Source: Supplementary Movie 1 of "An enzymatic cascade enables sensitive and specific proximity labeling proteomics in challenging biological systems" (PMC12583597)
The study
The authors develop a proximity labelling method for small cell compartments such as the primary cilium. It pairs the peroxidase APEX2 with a D-amino acid oxidase (DAAO), which makes hydrogen peroxide locally when given a D-amino acid. They also ask what this does to the cilium's function.

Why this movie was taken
It is the untreated condition in a set of three; the other two films follow 30 min of D-methionine, without or with biotin tyramide. Live IMCD3 cells (mouse kidney epithelium) were transiently transfected with IFT38-GFP-APEX2 and a cilia-targeted DAAO, then serum-starved for 24 h to induce cilia. No labelling substrates were given. The single greyscale channel is GFP fluorescence, reporting IFT38, a protein of the intraflagellar transport machinery. DAAO is not visible. One panel, Leica DMi8 microscope, 63x oil objective, cells in PBS. One frame per second for 2 min (printed clock 00:00 to 02:00 min), played at 20 frames per second. Scale bar 5 µm. No structure is labelled in the frames.

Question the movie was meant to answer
How does the IFT38-GFP signal behave over time in an untreated cell expressing both enzymes?

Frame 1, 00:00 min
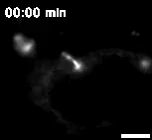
The primary cilium projects from this kidney epithelial cell as a microtubule-based antenna, here about 3.5 µm long, and IFT38-GFP-APEX2 is concentrated along it. IFT38 (CLUAP1) belongs to the IFT-B complex. From other work, IFT-B and IFT-A assemble into trains at the ciliary base; kinesin-2 carries them to the tip and dynein-2 brings them back, typically at a few tenths to about one micrometre per second. A train could therefore cross this cilium in several seconds, so one frame per second can catch movement but samples each trip sparsely.

The brightest signal lies at one end, next to faint cytoplasmic fluorescence, so this is probably the base, where an IFT pool docks around the basal body. The shaft is uneven, with a separate brighter patch toward the dimmer, presumably distal end, consistent with trains or train clusters, though one frame cannot show whether they move. The dim cytoplasm curves around a dark area that is probably the nucleus. The rounded bright bodies away from the cilium are unidentified, possibly out-of-focus accumulations of the expressed protein.

Without D-amino acid, DAAO should make little peroxide, so the film tests whether IFT38 still moves in a cilium carrying both enzymes, the baseline for the treated cells.

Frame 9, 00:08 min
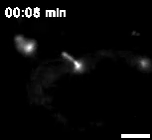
IFT38 redistributes within the cilium over these 8 s, which suggests that part of the axonemal pool is mobile. The distinct patch about 1 µm short of the tip persists for the first second, blurs by 3 s and is gone by 4 s, leaving the shaft more even. By 7 to 8 s the tip is slightly brighter than the shaft just below it, and the strong signal that extends from the base into the proximal shaft has drawn back a little, by about 0.2 µm, though the base is still elongated.

The patch probably represented one or more IFT trains that moved on or broke up. Arrival at the tip would imply roughly 0.2 µm/s, a little below the 0.40 to 0.46 µm/s measured for IFT proteins in this cell type (PMC4171540), but no single train can be followed continuously, so direction remains uncertain. A slight focus change or cilium tilt could contribute, although the cilium's length and position hold steady.

The bright basal pool persists, consistent with a reservoir that exchanges with the shaft.

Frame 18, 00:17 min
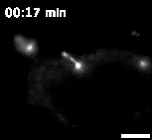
IFT38 enters the shaft from the basal pool in this interval, as expected if trains are being loaded. At 10 to 11 s the strong basal signal reaches into the proximal shaft; a shoulder of extra IFT38 then lies near 1.1 µm at 12 s, and by 14 s a separate spot stands about 1.5 µm from the base, nearly halfway along the cilium. That outward shift, roughly 0.2 µm/s, is slower than the average for IFT in these cells but is in the anterograde direction. By 16 to 17 s the basal pool is rounded and compact.

The order fits an anterograde train, or a cluster of them, leaving the base on kinesin-2. The spot then hardly advances between 14 and 17 s, so it has probably stalled, or successive trains overlap at this sampling rate.

The tip stays brighter than the shaft just below it, consistent with an IFT38 pool where trains turn around. Its extra brightness at 17 s is weaker evidence, because structures outside the cilium sharpen too.

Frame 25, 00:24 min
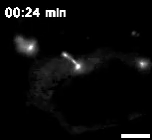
Part of the IFT38 pool stays in the shaft for many seconds instead of running straight through it. The spot that stalled about 1.5 µm from the base persists throughout this interval. It becomes brightest at 19 to 20 s, then fades and lies only about 1.0 to 1.1 µm from the base by 24 s. That basal creep, roughly 0.06 µm/s, is far slower than the 0.39 to 0.46 µm/s measured for retrograde IFT in IMCD3 cells (PMC4171540), so the material that seemed to enter the shaft earlier is now drifting back rather than continuing to the tip.

The spot is probably a paused or slowly retreating train cluster. Its brightening could mean that other trains joined or overlapped it, and its fading that IFT38 moved on, but faster trips between frames would be missed.

The tip brightens at 23 to 24 s as the shaft spot fades. IFT38 may be arriving there, although no train is seen crossing the distal shaft and a small tilt or focus change could contribute. The base remains the brightest pool.

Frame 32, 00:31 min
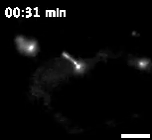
IFT38 keeps creeping toward the base, supporting the idea of a slowly retreating or repeatedly stalling train cluster. The proximal shaft spot moves from about 1.0 µm to roughly 0.7 µm from the basal pool, about 0.04 µm/s and similar to its earlier pace. It is brightest at 26 to 27 s, dims sharply at 28 s, recovers by 29 to 30 s and is still separate at 31 s, so it has not visibly merged with the base. Steady dynein-2 transport would probably have cleared this distance within a second or two; trains passing through a slow zone could also produce such a drifting spot.

The tip pool is less concentrated by 31 s, when IFT38 is spread more evenly along the distal shaft. It rebrightens briefly at 28 s before this, so some IFT38 may be leaving the tip on retrograde trains, but no discrete train is traceable and focus may contribute. The basal reservoir stays bright and cilium length is unchanged.

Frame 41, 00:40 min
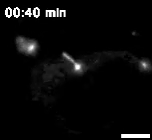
The creeping IFT38 cluster appears to reach the basal pool, as expected for a net retrograde return of IFT-B to its reservoir. At 32 s it is still a separate spot, about 0.7 µm from the base. By 34 to 36 s it is only a shoulder on the basal signal, by 37 to 38 s a taper, and by 40 s the base is rounded and slightly broader, with no separate spot. The approach stays slow, at about 0.03 to 0.05 µm/s, so intermittent dynein-2 movement or repeated stalling still fits better than one steady run. Optical blur hides the last few tenths of a micrometre, so the cluster could instead have dispersed just above the base.

The remaining shaft holds a dimmer, fairly even IFT38 signal by 40 s, with no traceable train leaving the base or tip. Its dimming fits a net loss of IFT38 to the base, though bleaching or slight defocus could contribute. Cilium length is unchanged.

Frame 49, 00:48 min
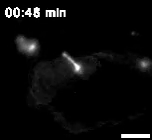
IFT38 is probably re-entering the shaft from the basal pool, as expected if the reservoir loads new anterograde trains after the slow return seen earlier. The pool stays rounded until about 43 s, then tapers into the proximal shaft from 44 s and is clearly drawn out along the cilium axis by 48 s. No spot separates from it, so this could be trains queuing or entering close together, and kinesin-2 movement is inferred rather than seen.

The shaft regains signal, most clearly near the base by 47 to 48 s, which argues against bleaching as the main cause of the earlier dimming. IFT38 also forms a small bulb at the tip from about 44 s, consistent with a turnaround pool, but no train is seen linking it to the base.

The cytoplasmic rim becomes clearer while the right-hand body blurs, so a focus shift probably contributes to these gains. Cilium length is unchanged.

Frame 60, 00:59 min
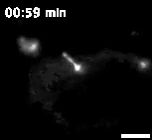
The basal IFT38 pool stays drawn out into the proximal shaft until about 55 s, then becomes more compact by 57 to 58 s, so whatever was loading at 48 s has either moved on or fallen back. The taper is longest at 55 s, when it reaches about 1.1 µm. At 59 s the shaft side of the base brightens again, which could be new IFT38 gathering to enter, but no separate spot has left it.

IFT38 is also enriched in the middle of the shaft for most of this interval: about 2 µm from the base at 49 to 54 s, then near 1.5 µm at 56 s and 1.8 µm by 58 to 59 s. The last shift follows the long taper at 55 s and fits a weak, slow anterograde movement, but the signal is faint and overlaps the earlier enrichment, so it is not a securely tracked train.

The small tip bulb has now lasted about 15 s, longer than one train should take to pass, which favours a standing turnaround pool replenished or held there. Because the cytoplasmic rim fades and the right-hand body sharpens, focus may account for some of the shaft change. Cilium length is unchanged.

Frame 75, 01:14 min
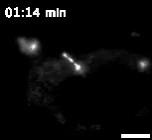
IFT38 makes an anterograde trip from base to tip here, the clearest single run so far. A bulge leaves the basal pool at 60 s, about 0.6 to 0.7 µm out, reaches about 1.0 µm at 61 s and 1.3 to 1.4 µm at 62 s, and slows there until 64 s. It then passes 2.0 µm at 66 s, 2.2 µm at 67 s and about 2.6 µm at 68 s, and the tip brightens at 69 s. The trip averages about 0.25 µm/s and its last micrometre about 0.35 µm/s, close to the 0.40 to 0.45 µm/s reported for anterograde IFT in IMCD3 cells (PMC4171540), so kinesin-2 transport with a pause is the natural reading. It ran through the fainter mid-shaft enrichment seen at 59 s, and a spot about 1.6 µm out remains behind.

The tip was weak at 62 to 64 s and stays brighter through 74 s, so its turnaround pool drains and refills.

A second proximal spot appears about 0.7 µm from the base at 71 s. By 73 s it is gone and the mid-shaft cluster, about 1.7 µm out, is brighter and longer, as if another train had joined it, although the step between is not resolved.

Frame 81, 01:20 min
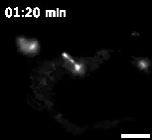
IFT38 appears to leave the mid-shaft cluster while the tip pool grows, as expected if part of the cluster travelled on toward the tip and part stayed behind. The cluster is bright and elongated at 74 to 75 s, about 1.7 µm from the base. It shrinks at 76 to 77 s to a small, dimmer spot near 1.5 µm, which then barely moves through 80 s. Over the same seconds, the bright tip signal lengthens down the distal shaft. No train is resolved crossing between the two, so local loss from the cluster and separate changes at the tip remain possible.

The spot's small basal shift need not mean dynein-2 transport, because losing the distal part of an elongated cluster would also move its centre toward the base. Its position again near mid-shaft supports a place where some trains slow or stall. The basal reservoir stays bright, with a dimmer gap below the spot, so the spot has not returned to it.

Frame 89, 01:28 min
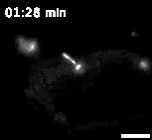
IFT38 creeps toward the base from two places at once, as expected if trains leave the tip pool and the mid-shaft cluster retreats. The mid-shaft spot drifts from about 1.5 µm from the base at 80 s to 1.4 µm at 84 s and roughly 1.2 µm by 88 s, brightening on the way. Over the same seconds, the distal pool lengthens toward the base, and its peak shifts by about 0.3 µm away from the tip. The tip itself stays at the same distance from the base, so tilt or drift of the whole cilium does not explain the shift.

The spot's pace, about 0.04 µm/s, resembles the slow return seen at 14 to 35 s and continues the small basal shift after 74 s, which now looks more like real movement than a change in cluster shape. It is about a tenth of usual retrograde IFT speed, so stalling, or fast trains passing through a slow zone, remains likelier than steady dynein-2 transport.

The stretch between spot and distal pool fills in but stays dimmer than either, so they have not merged. A dim gap also separates the spot from the bright base, so this IFT38 has not visibly rejoined the reservoir.

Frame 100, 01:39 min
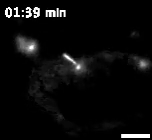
The slowly retreating IFT38 cluster nears the base while new signal fills the shaft behind it. The spot moves from about 1.2 µm at 88 s to 0.9 to 1.0 µm by 94 s; it dims at 92 s and brightens sharply at 93 s. It can be traced back to the mid-shaft cluster of 74 s, so this return covers about 0.8 µm in 20 s, roughly 0.04 µm/s, much like the first one. From 94 s the spot stops retreating and weakens.

A new cluster appears about 1.7 µm out at 94 s, brightens through 96 s and lies nearly 2 µm out at 97 s, when it joins the distal pool. By 97 to 99 s a bright band fills roughly the distal two-thirds of the shaft. Total IFT38 signal along the cilium rises by about 15% between 94 and 97 s, which fits new trains entering, but the cluster grows in place before it shifts, so IFT38 from the proximal spot or from the tip could also feed it.

The basal pool's bright core is smaller by 98 to 99 s, but the total light around the base is not lower, so this does not show a reservoir emptying into the shaft; focus is a likely contributor.

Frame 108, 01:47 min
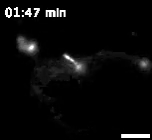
IFT38 gathers into separate clusters along the shaft. At 100 s the signal runs almost continuously from tip to base. From 101 s a mid-shaft cluster about 1.7 µm out can be made out, with a spot 0.7 to 0.9 µm from the base that is strongest at 102 s. Both are still present at 104 s, so the mid-shaft cluster is not that spot moved outward, and no anterograde run can be claimed here. The mid-shaft cluster instead slips back to about 1.4 µm by 106 to 107 s, at about 0.05 µm/s, another slow basal drift. The brightest cluster stands about 2.3 to 2.5 µm out, set back from the tip, where trains may be held or turning around.

The basal pool becomes dim and diffuse by 106 to 107 s, so it is no longer the most concentrated pool. Its light mostly spreads out rather than disappearing: the total around the base is nearly unchanged, and shaft IFT38 falls slightly instead of rising. Defocus of the base therefore explains the dimming better than export into the shaft.

The visible tip also moves about 0.25 µm closer to the base. Tilting of the cilium, which would also defocus its base, is the likeliest reason, although loss of IFT38 from the extreme tip would look similar.

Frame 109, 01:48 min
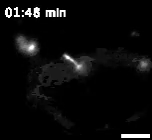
IFT38 keeps nearly the same distribution over this single second, so most of the shaft pool is stalled or moving more slowly than a typical IFT train, which would cover a few tenths of a micrometre or more. The distal cluster stays about 2.5 to 2.6 µm from the base and remains the brightest pool in the cilium. The mid-shaft cluster is still about 1.6 to 1.7 µm out, but it is dimmer and less clearly separated from the distal one, so some of its IFT38 may have moved on or spread along the shaft.

The proximal shaft now links more evenly to a slightly more compact basal pool, and the small gap and spot just above the base are no longer distinct. Loading from the reservoir or retrograde return could each do this, but one frame cannot separate them. The cytoplasm's texture also changes abruptly, probably from video encoding, so these faint changes are weak evidence for transport. Cilium length is unchanged.

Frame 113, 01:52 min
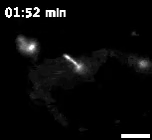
IFT38 in the mid-shaft dims while a spot grows nearer the base, and the distal pool stays put. The mid-shaft cluster is separate again at 109 s, about 1.4 to 1.6 µm from the base, so its blurring at 108 s was not yet a lasting dispersal. It fades by 110 to 112 s. Over the same seconds a proximal spot, 0.6 to 0.9 µm from the base, becomes brighter and clearly outlined and overtakes the mid-shaft signal by 112 s.

The opposite changes fit retrograde transfer of some IFT38 from the stalled cluster toward the base, as dynein-2 would carry it. No train is resolved between the two positions, however, so fresh loading from the base could equally build the proximal spot while the mid-shaft cluster breaks up toward the tip.

The distal cluster remains roughly 2.3 to 2.5 µm from the base and is the brightest part of the cilium. It has held there for several seconds, longer than a train in steady transit, which favours a turnaround or queuing pool near the tip. The basal pool stays dim and diffuse, probably in part from defocus.

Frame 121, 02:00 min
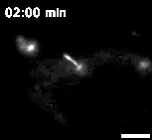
The proximal IFT38 spot persists above the base for several seconds while the basal pool sharpens and blurs again. The spot, 0.7 to 0.9 µm from the base, is brightest at 113 to 115 s, hardly moves, and is weaker but not lost from 116 s, with a partial return at 120 s. IFT38 is therefore held in the proximal shaft rather than passing through it, and its later dimming does not reveal which way it went.

The base is more compact and brighter from 113 to 116 s, then fades from 117 s and is dim and diffuse by 119 to 120 s. The total light around it changes little, so focus or tilt probably accounts for much of this, although exchange with the shaft could contribute.

The distal pool stays about 2.3 to 2.5 µm from the base throughout, so IFT38 is held or continually replaced there. Over the full two minutes, IFT38 keeps redistributing along the cilium, with at least one followed trip to the tip and repeated slow basal drifts, consistent with ongoing IFT in this untreated cell. The visible cilium ends about 0.3 µm shorter than during most of the film, probably because it has tilted.

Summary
The primary cilium is built and maintained by intraflagellar transport (IFT). From other work, kinesin-2 carries IFT trains to the tip and dynein-2 returns them, at about 0.4 to 0.45 µm/s each way in IMCD3 cells (PMC4171540). Here IFT38-GFP marks a pool at the probable base and a changing pool along a cilium of about 3.5 µm.

IFT38 redistributed within seconds. A distal patch vanished by 4 s. From 10 to 14 s a shoulder moved out from the base to form a spot about 1.5 µm along, which stalled, then from about 17 to 35 s crept back at roughly 0.05 µm/s and apparently merged with the basal pool. At 60 to 69 s a bulge left the base, paused near 1.4 µm and reached the tip, averaging about 0.25 µm/s. A spot at 71 s may mark a second departure. The mid-shaft cluster left at 74 s then crept back from 1.7 to 0.9 µm by 94 s, while IFT38 also spread back from the tip. By 97 to 99 s a band filled the distal two-thirds, and it broke into clusters from 101 s. The basal signal then became diffuse, sharpened at 113 to 116 s and blurred again, leaving the most concentrated signal about 2.3 to 2.5 µm out.

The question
The movie answers partly. In this untreated cell expressing IFT38-GFP-APEX2, IFT38 keeps redistributing for two minutes. The run at 60 to 69 s is the best evidence: it can be followed from base to tip at a near-normal anterograde speed. Movement toward the base is also visible, at 17 to 35 s and 74 to 94 s, but about ten times slower than usual retrograde IFT. This is consistent with ongoing IFT.

Normal-speed retrograde transport is not demonstrated: at one frame per second most trips are unresolved, so train frequency is uncertain. Focus and tilt alter brightness, most clearly after 100 s, when the visible cilium shortens by about 0.3 µm and the base blurs. DAAO is unseen, so its presence rests on the background. One cilium cannot show that the enzymes are harmless; that needs cells lacking them, and treated cells for the labelling effect.

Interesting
First, IFT38 clusters stall or slow about 1.4 to 1.7 µm from the base (14, 62 to 64, 69 to 75 and 101 to 107 s), even during the run that reached the tip. Trains may slow there, perhaps at a change in the axoneme, or overlap by chance. Confidence is moderate for the recurrence, low for the cause. Imaging at 5 to 10 frames per second with kymographs, then electron tomography of the same cilia, would test this.

Second, outward movement is fast and basal movement slow. Two drifts of about 0.8 µm each took close to 20 s, at 0.04 to 0.05 µm/s, while the tip stayed in place, so whole-cilium tilt does not explain them. They could be repeated stalling, a slow zone through which faster trains pass, or an effect of the overexpressed fusion. Confidence is high for the drift, low for its mechanism. Sparse photoactivation of tagged IFT38, with and without acute dynein-2 inhibition, could separate these.

Third, the most concentrated ciliary pool shifts from base to distal shaft after about 106 s. Light around the base spreads out with little loss, and shaft signal does not rise, so tilt or defocus of the base is likelier than emptying of the reservoir. The distal pool also sits farther back from its original place at the tip, which could be tilt or slow retrograde movement. Confidence is moderate that focus contributes, low for the rest. Fast z-stacks with basal-body and ciliary-membrane markers, plus FRAP of each pool, would test it.

